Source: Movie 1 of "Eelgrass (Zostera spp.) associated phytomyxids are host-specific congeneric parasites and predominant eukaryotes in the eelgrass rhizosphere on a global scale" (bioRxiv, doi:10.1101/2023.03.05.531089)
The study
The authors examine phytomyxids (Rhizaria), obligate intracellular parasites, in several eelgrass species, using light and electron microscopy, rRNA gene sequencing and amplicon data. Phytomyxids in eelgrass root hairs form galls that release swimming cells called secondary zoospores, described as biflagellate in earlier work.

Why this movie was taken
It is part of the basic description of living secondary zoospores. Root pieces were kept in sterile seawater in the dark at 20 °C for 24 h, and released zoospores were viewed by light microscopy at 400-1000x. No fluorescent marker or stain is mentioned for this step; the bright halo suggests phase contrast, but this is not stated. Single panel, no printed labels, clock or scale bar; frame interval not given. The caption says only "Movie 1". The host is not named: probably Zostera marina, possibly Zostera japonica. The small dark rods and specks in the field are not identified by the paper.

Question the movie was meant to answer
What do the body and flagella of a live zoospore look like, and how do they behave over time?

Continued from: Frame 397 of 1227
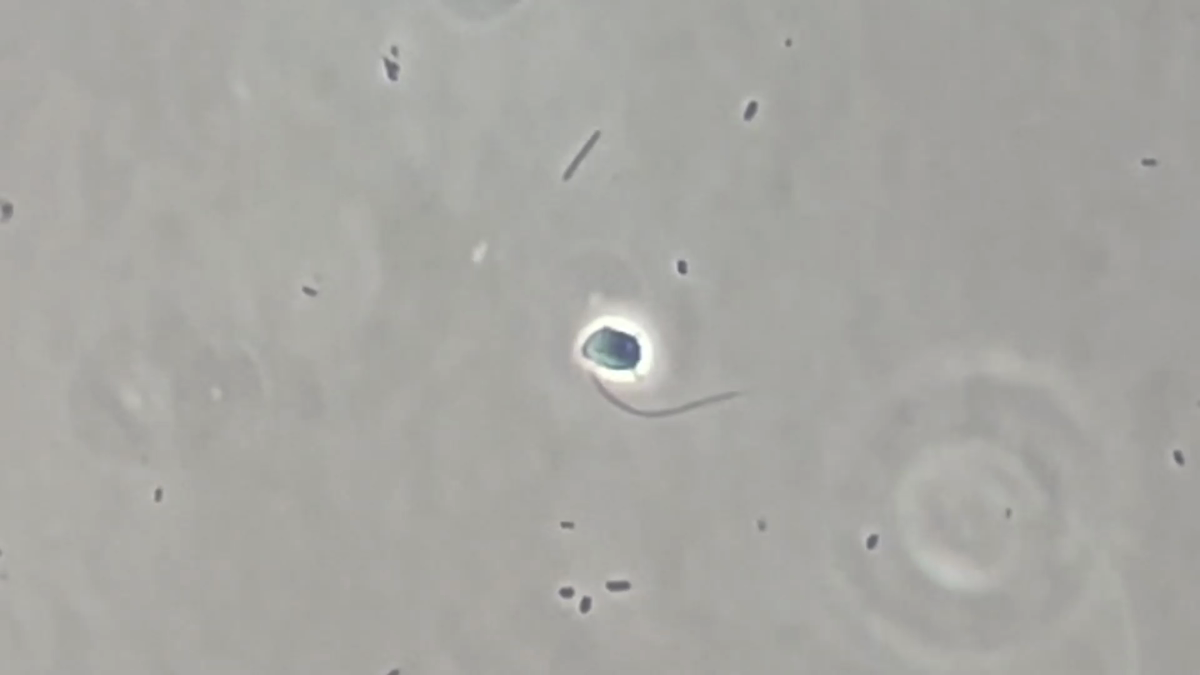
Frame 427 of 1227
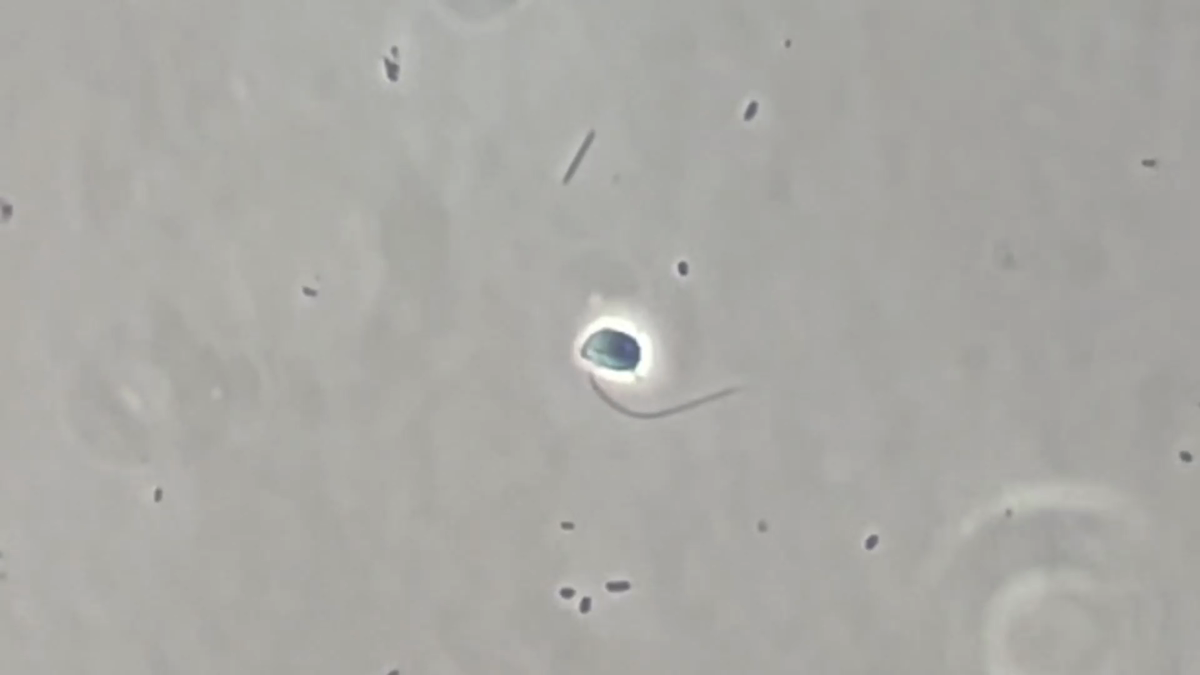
The resting zoospore's flagellum opens slightly further, then interrupts its recovery with a small, quick closure toward the denser end. Its tip moves back by about a quarter of a body length within about nine frames, as the curve near its base tightens, and then it holds. A slow recoil would not reverse so abruptly, and the neighbour is leaving at the time, so a brief, weak burst of dynein bending near the base fits best; thermal motion or a passing disturbance is less likely. The pale spike persists.

The second cell travels another two to three zoospore body lengths on a wavering path. Its rings stop spreading and narrow a little, so it has probably levelled off in depth. Wavering is common in flagellates that swim in a helix, but that is a guess here.

The bright particle that turned back now runs steadily away until it leaves view, which strengthens the reading of a swimming bacterium that reversed. Another probable bacterium rises or sinks through the focal plane, changing from bright to a dark rod. It turns along a bent path and blurs out again, probably swimming in three dimensions while the zoospore's nearest rods stay put.

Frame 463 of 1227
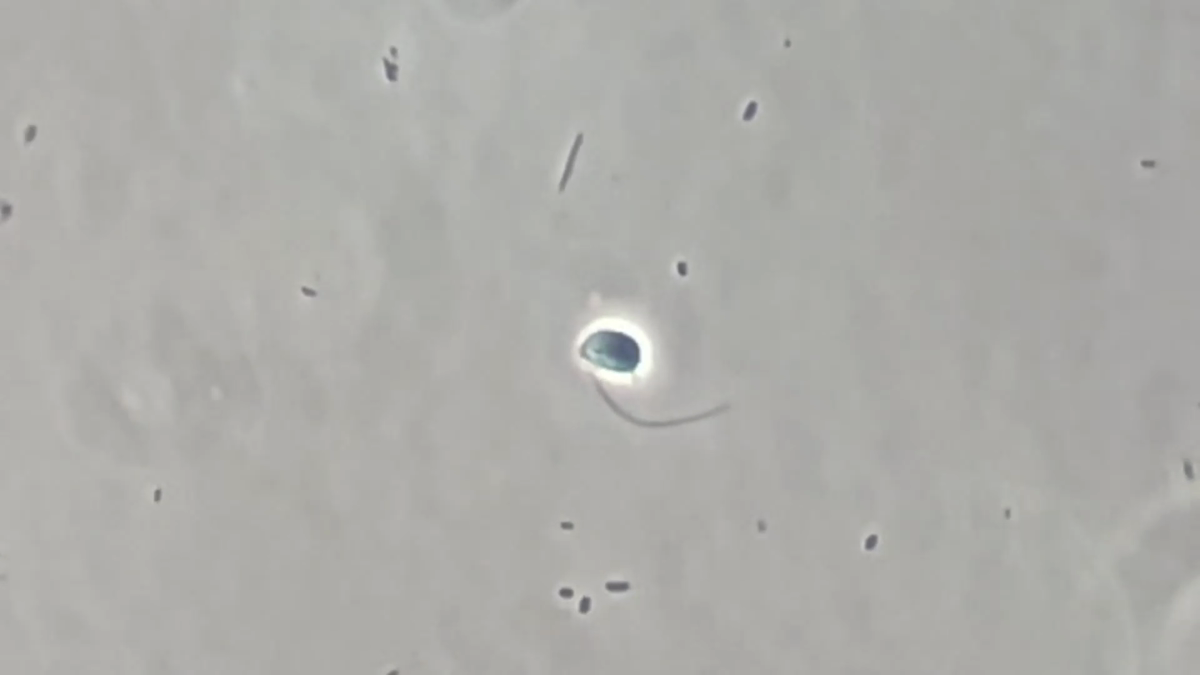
The zoospore remains in place while its flagellum swings outward again, the tip covering roughly half a body length. Most of this comes early, then the swing slows and, at the very end, turns into a small quick closure. The shaft keeps nearly the same curve, so it pivots mainly near its base. The outward part starts straight after the last small closure and slows as it goes, so it is probably elastic recovery from that bend against drag, as after the large stroke, with no active outward stroke needed. The neighbour is leaving and not moving in the tip's direction, so water drag is unlikely. The body outline also smooths, so slight rolling of the cell could carry the flagellum. The pale spike persists.

The second cell travels mostly out of view, then lingers at the edge, its centre hidden, so it may have slowed or turned. A dark rod near its path pivots and shifts slightly, perhaps stirred by its wake, though smaller neighbours stay still. The bacterium that had blurred out probably reappears as a bright particle and runs fairly straight out of view. The long rod near the zoospore turns slowly by about ten degrees, consistent with a loose tether.

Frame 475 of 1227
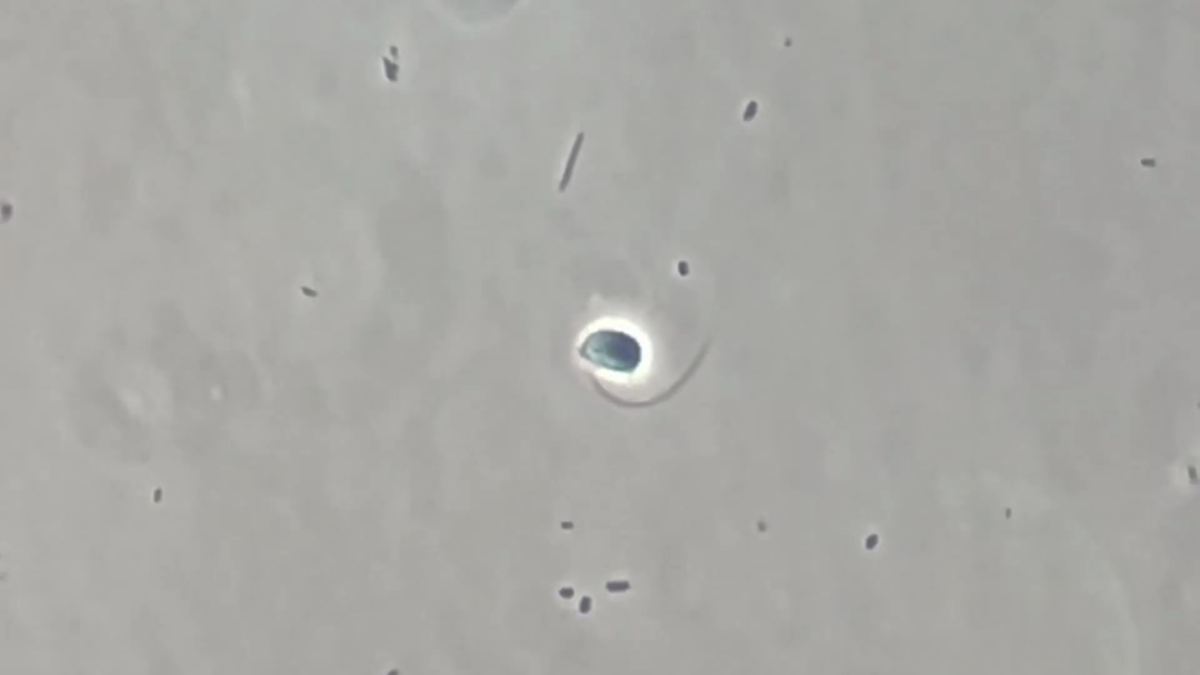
The zoospore's flagellum reverses its last outward swing and beats back toward the denser end of the body, in the same direction as the large stroke but much less far. The tip travels a little more than one body length, mostly in the first half of the interval, and then the flagellum nearly holds its new shape. The curve deepens along the basal half and middle of the shaft first. By the end the base is already starting to reopen while the outer part is still curling in, so the bend passes outward along the shaft. Renewed dynein activity probably drives this, because thermal jiggling would not normally give such a quick, directed bend followed by a hold; some of the delay in the outer part could be drag. The body keeps its place. The outermost part fades, perhaps tilting out of focus. The pale spike persists, still unidentified.

The second cell lingers briefly at the edge, then moves almost wholly out of view. It is many body lengths away as the flagellum bends, so water drag is an unlikely cause. The rod beside its path shifts only slightly. Another probable bacterium abruptly disappears near the opposite edge, either by leaving view or by losing focus.

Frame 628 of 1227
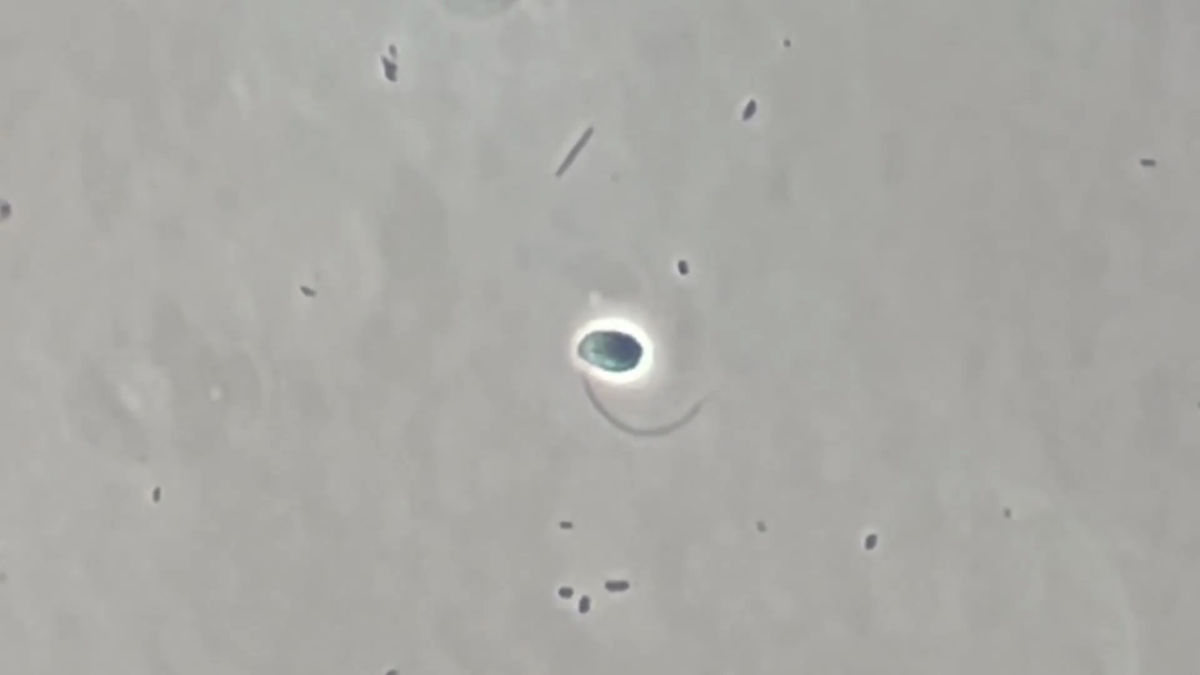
The zoospore's flagellum releases its last bend slowly and then beats again, so quick closures alternate with long openings. The tip first moves away from the denser end by about one body length and nearly holds still. It makes a small closure, then opens again by most of a body length as the whole arc drops farther from the body. In the last dozen frames the basal part suddenly swings toward the denser end while the outer arc keeps its shape; the middle and then the outer part follow, bringing the tip back by more than half a body length. The slow openings fit elastic recoil against drag. The abrupt, base-first closure fits a brief burst of dynein activity, unless the cell is rolling slightly. The body does not advance.

The lighter end loses its small point and becomes rounder, perhaps through deformation or rolling. The pale spike at the denser end disappears early in the interval as its corner smooths out, so it was probably a fine projection of the cell or something held to it. The pale bump beside the lighter half, across from the flagellar base, is a separate feature and has not moved.

The long rod pivots another 10 to 15 degrees, probably loosely tethered. Probable bacteria pass in and out of focus, without touching the zoospore.

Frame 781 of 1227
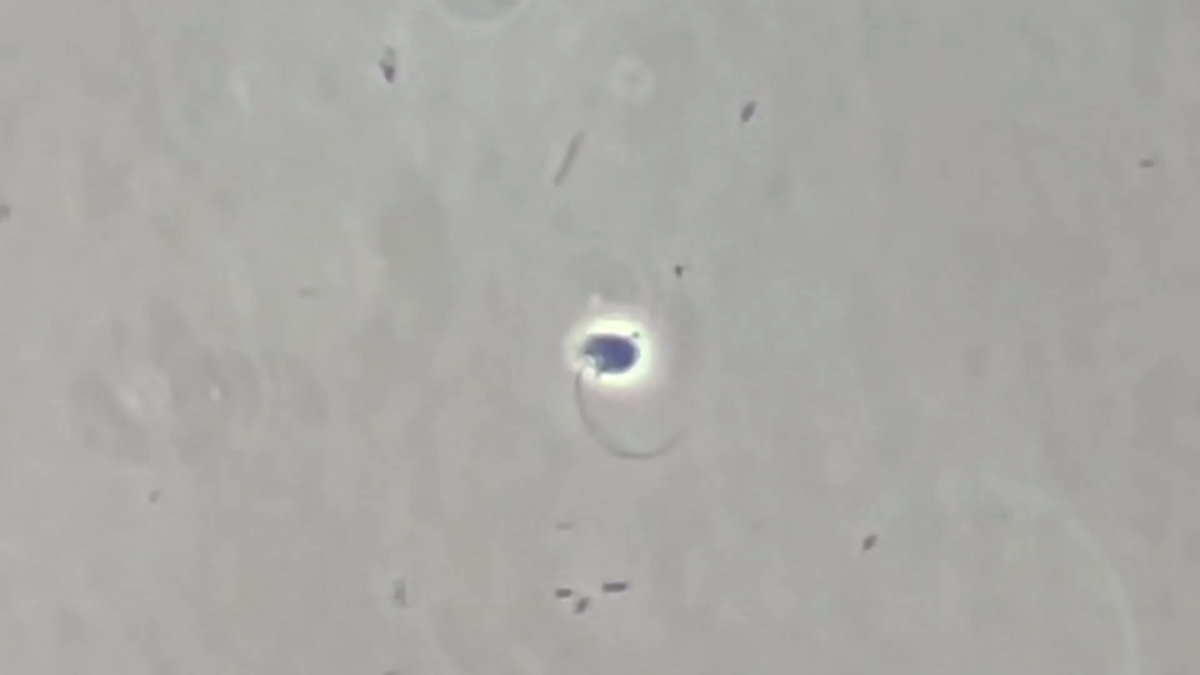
The resting zoospore's flagellum beats several more times toward the denser end and slowly releases, so the cell still drives isolated strokes without swimming. A first quick closure is followed, after a short pause, by a second before the first has relaxed. Together they carry the tip about one and a half body lengths as the arc closes around the body. After a partial release comes a third, smaller closure. The flagellum then opens far more slowly than it closed, settling about half a body length beyond where it began. Each closure begins in the basal half, which fits brief dynein activity near the base followed by recoil against drag, though slight rolling is possible.

The body and neighbouring rods then blur together and partly return, so this is refocusing rather than a change in the cell. The bright lobes near the flagellar base may likewise be optical. The pale bump beside the lighter half keeps its sharpness and exact place throughout, so it is probably dirt in the optics, not a second flagellum.

A tiny dark speck appears beside the denser end, shifting slightly, perhaps a bacterium. The long rod pivots about 15 degrees further.

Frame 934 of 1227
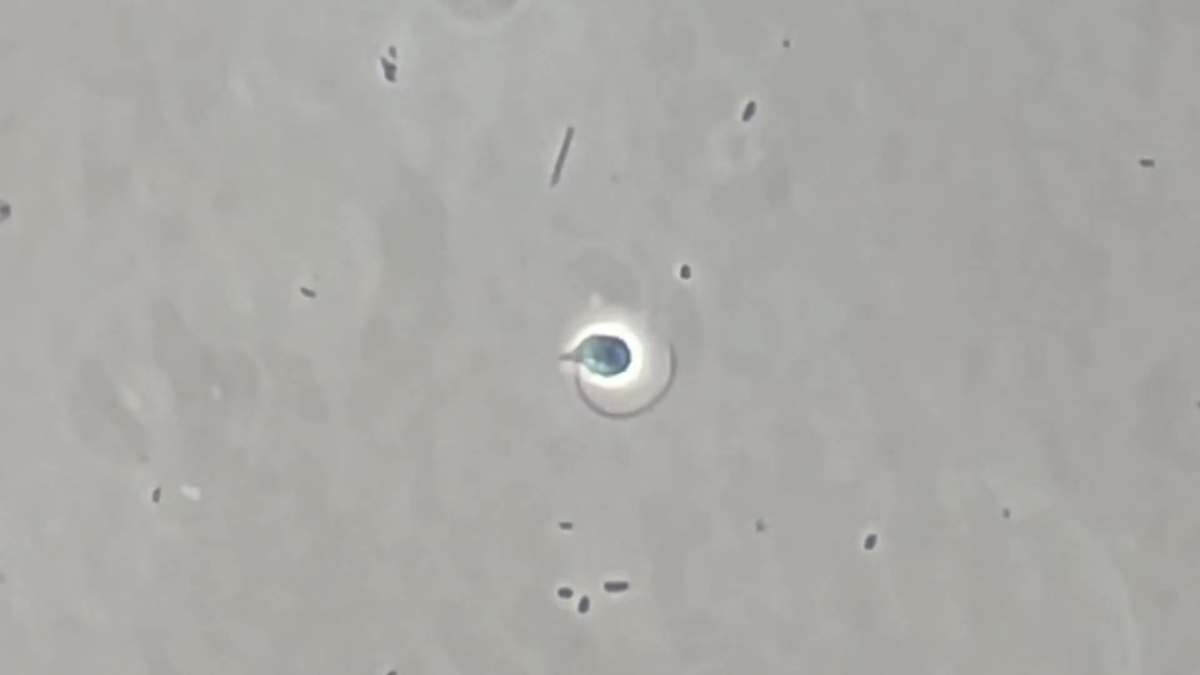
The zoospore makes another isolated beat and, after a second spell out of focus, shows a short projection that may be its second flagellum. The basal half of the long flagellum swings toward the denser end first while the outer hook lags. The bend then passes outward, carrying the tip about two body lengths in roughly a dozen frames. The tip then falls back by about half a body length as the basal part reopens, and the flagellum settles as a round arc about the cell. The quick, base-first closure and slow release again fit brief dynein activity followed by recoil against drag. The body stays in place, so the stroke produces no swimming.

The short projection is about a third of the body length and extends from the lighter end, near the long flagellum's base but separated from its shaft. That end was still blunt when last in focus, so the cell deformed or rolled while blurred. The position fits the short flagellum of a biflagellate zoospore. However, the projection tapers from the body and does not visibly beat, so it could be drawn-out cytoplasm. The body also becomes shorter and rounder.

The long rod rocks back and forth rather than turning steadily, which better fits thermal motion on a tether.

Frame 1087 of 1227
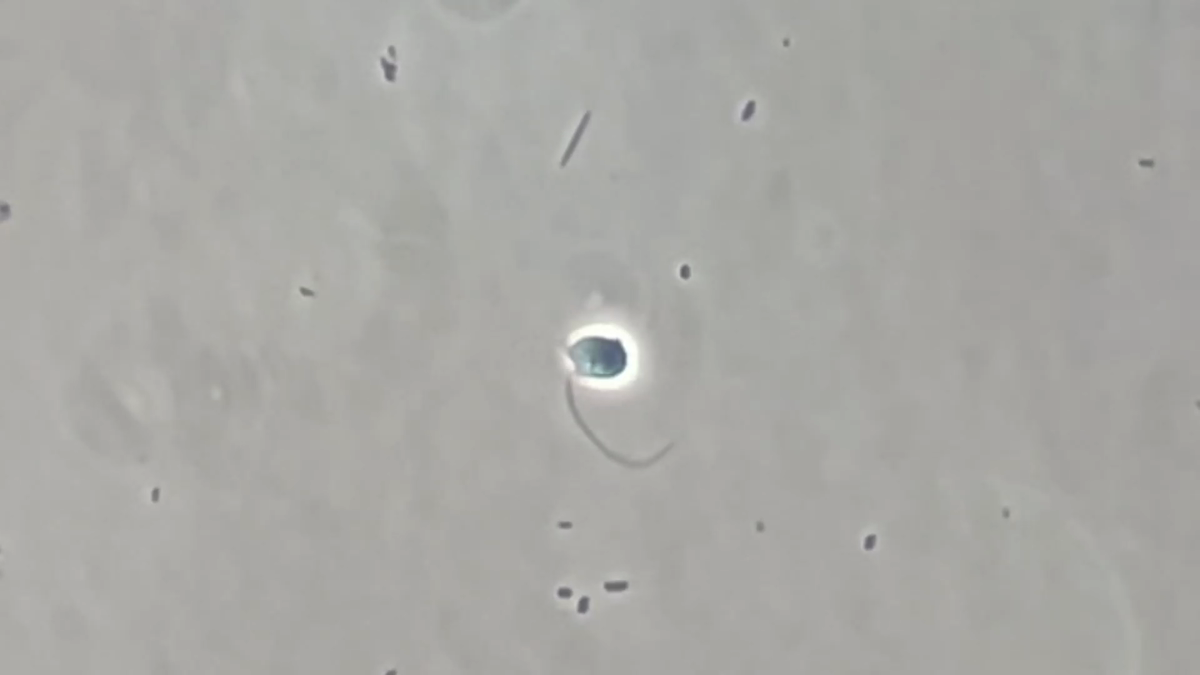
The zoospore's long flagellum releases its last stroke, opening from a round arc around the body into a broad open hook. It moves little at first, then faster, and slows near the end, carrying its tip nearly two body lengths as the basal half straightens. This opening lasts many times longer than the closure before it. The slowing and lack of a travelling wave fit declining dynein activity and elastic recoil against drag, though weak active bending could contribute. The cell still does not swim.

The short projection first lengthens to about half a body length. It then tilts away from the long flagellum, shortens and disappears within about thirty frames, as the lighter end becomes blunt; a small point also shows at the denser end. The long flagellum's visible base hardly moves meanwhile, so the projection is not simply its kinked root. Nearby bacteria stay sharp, so refocusing alone is unlikely. A short flagellum may have swung toward the line of sight, slight rolling may have hidden it, or drawn-out cytoplasm may have retracted. Its identity as a second flagellum remains unproven.

The long rod shifts along with turning, so my tethered-end reading now looks less secure.

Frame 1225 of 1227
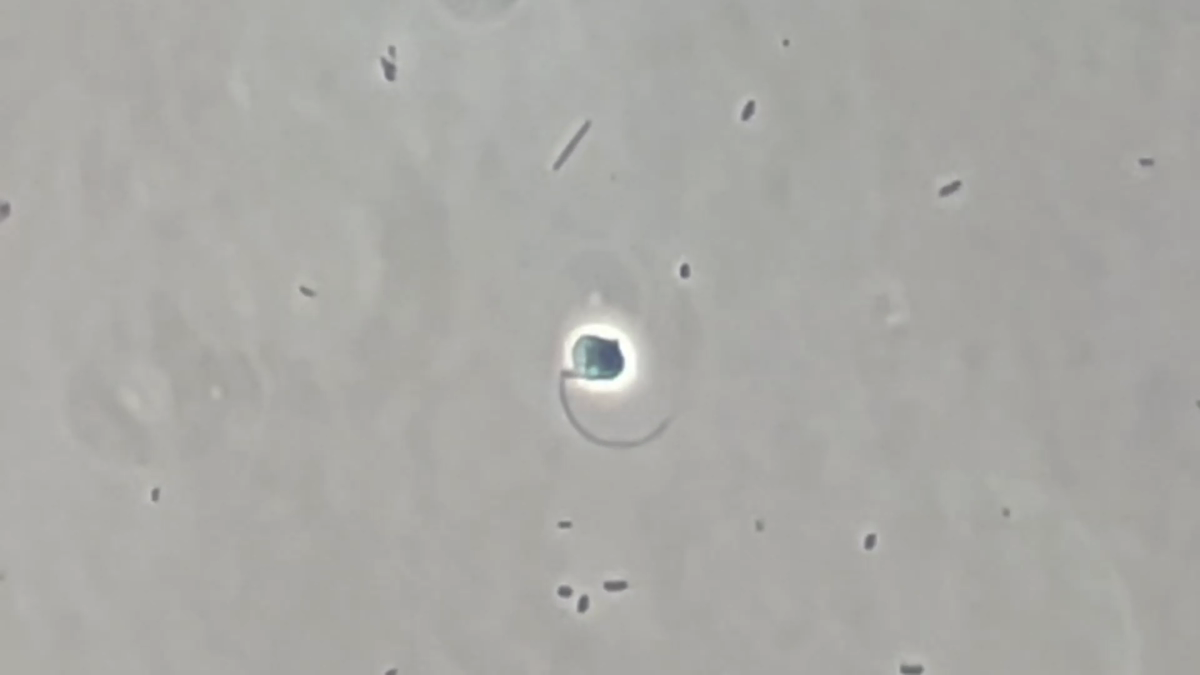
The zoospore makes two more isolated strokes without swimming. Its long flagellum closes toward the denser end, carrying its tip more than half a body length, then reopens and almost holds still. It closes again by about one and a half body lengths and partly releases. In both closures the basal half swings in first while the outer hook is carried along almost unchanged. The base is already reopening as the outer part finishes curling, so each stroke passes from base outward. Brief dynein bursts followed by slower recoil still fit best. A blurred probable bacterium passes close to the body before the second stroke, but none is seen nearby before the first, so contact is not needed.

A dark stub now emerges at the corner of the lighter end where the long flagellum arises. It looks like a dot as the second stroke begins, then a short bar that meets the shaft at a sharp corner. It is probably the long flagellum's kinked base, seen partly end-on, although an overlapping short flagellum or drawn-out cytoplasm is possible. It lies at a different corner from the earlier projection, so the two need not be the same structure. The body also shortens and its denser end becomes more pointed, through deformation or rolling. The movie thus nears its end with one flagellum clearly shown and a second unproven.

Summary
A phytomyxid secondary zoospore leaves a root-hair gall and probably seeks new eelgrass tissue, driven by dynein bending its flagella. This zoospore never swims, and its body creeps by only about a third of its length, so it is probably held to the glass. Its long flagellum, about three body lengths, drifts and swings weakly up to frame 223. It then beats in isolated strokes, always closing toward the denser end: a large double beat before frame 358, a small one by 427, and others by 475, 628, 781 (three), 934 and 1225 (two). A closure takes about ten to twenty frames; reopening usually lasts several times longer and slows as it goes. In the clearer strokes the basal half moves first and the bend passes outward. Brief dynein bursts, then elastic recoil against drag, probably explain this. The reopening after the large stroke slows smoothly while a probable second cell swims past, so it needs no push from that cell. The body shifts between oblong, angular and rounded outlines. With no frame interval given, real speeds are unknown.

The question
The movie answers this partly. The zoospore has a compact body, denser at one end, and one long flagellum emerging near the lighter end (frames 1, 223, 397, 628). The flagellum makes quick single closures and slow reopenings, with pauses, without propelling the cell (frames 358, 475, 628, 934, 1225). The second flagellum of the earlier biflagellate description is not shown convincingly. A pale bump beside the lighter half stays fixed during refocusing and is probably dirt; a separate fine spike at the denser end (frames 358 to 475) later disappears. The best candidate is the short projection near frames 934 to 1087, which lengthens, tilts and vanishes while the long flagellum's base stays put. It is at most half a body length, shorter than expected from the study's electron microscopy of Zostera marina zoospores (body 3.0 µm, flagella 4.5 and 14.4 µm), unless foreshortened. Normal swimming is not seen here; in Movie 2 of the same study a zoospore swims with its long flagellum trailing and undulating, so this cell's sparse beating is not the only behaviour.

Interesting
1. The flagellum closes fast, from the base outward, and reopens slowly, with long pauses (frames 358, 475, 628, 934, 1225). This could be a slowed beat after energy loss, a response to being stuck, or an avoidance-like response. I am confident of the pattern but not its cause, and drag alone could delay the outer half. High-speed imaging of free and attached zoospores, with ATP measurements, could separate these.

2. The body changes outline, from angular (223) through smooth (628) to short and pointed (1225). The wall-less cell may be deforming, perhaps before settling or encysting, but rolling could look similar. Confidence is moderate for real deformation and low for its purpose. Three-dimensional imaging with a membrane dye, followed by tracking of each cell's fate, would test it.

3. The lighter end carries a projection that moves apart from the long flagellum (934 to 1087), and later a stub at the flagellar corner (1225). The first could be the short flagellum or drawn-out cytoplasm; the second is more likely a kinked flagellar base. Confidence is low. Tubulin and membrane labelling, or electron microscopy of the same cell, would distinguish them.

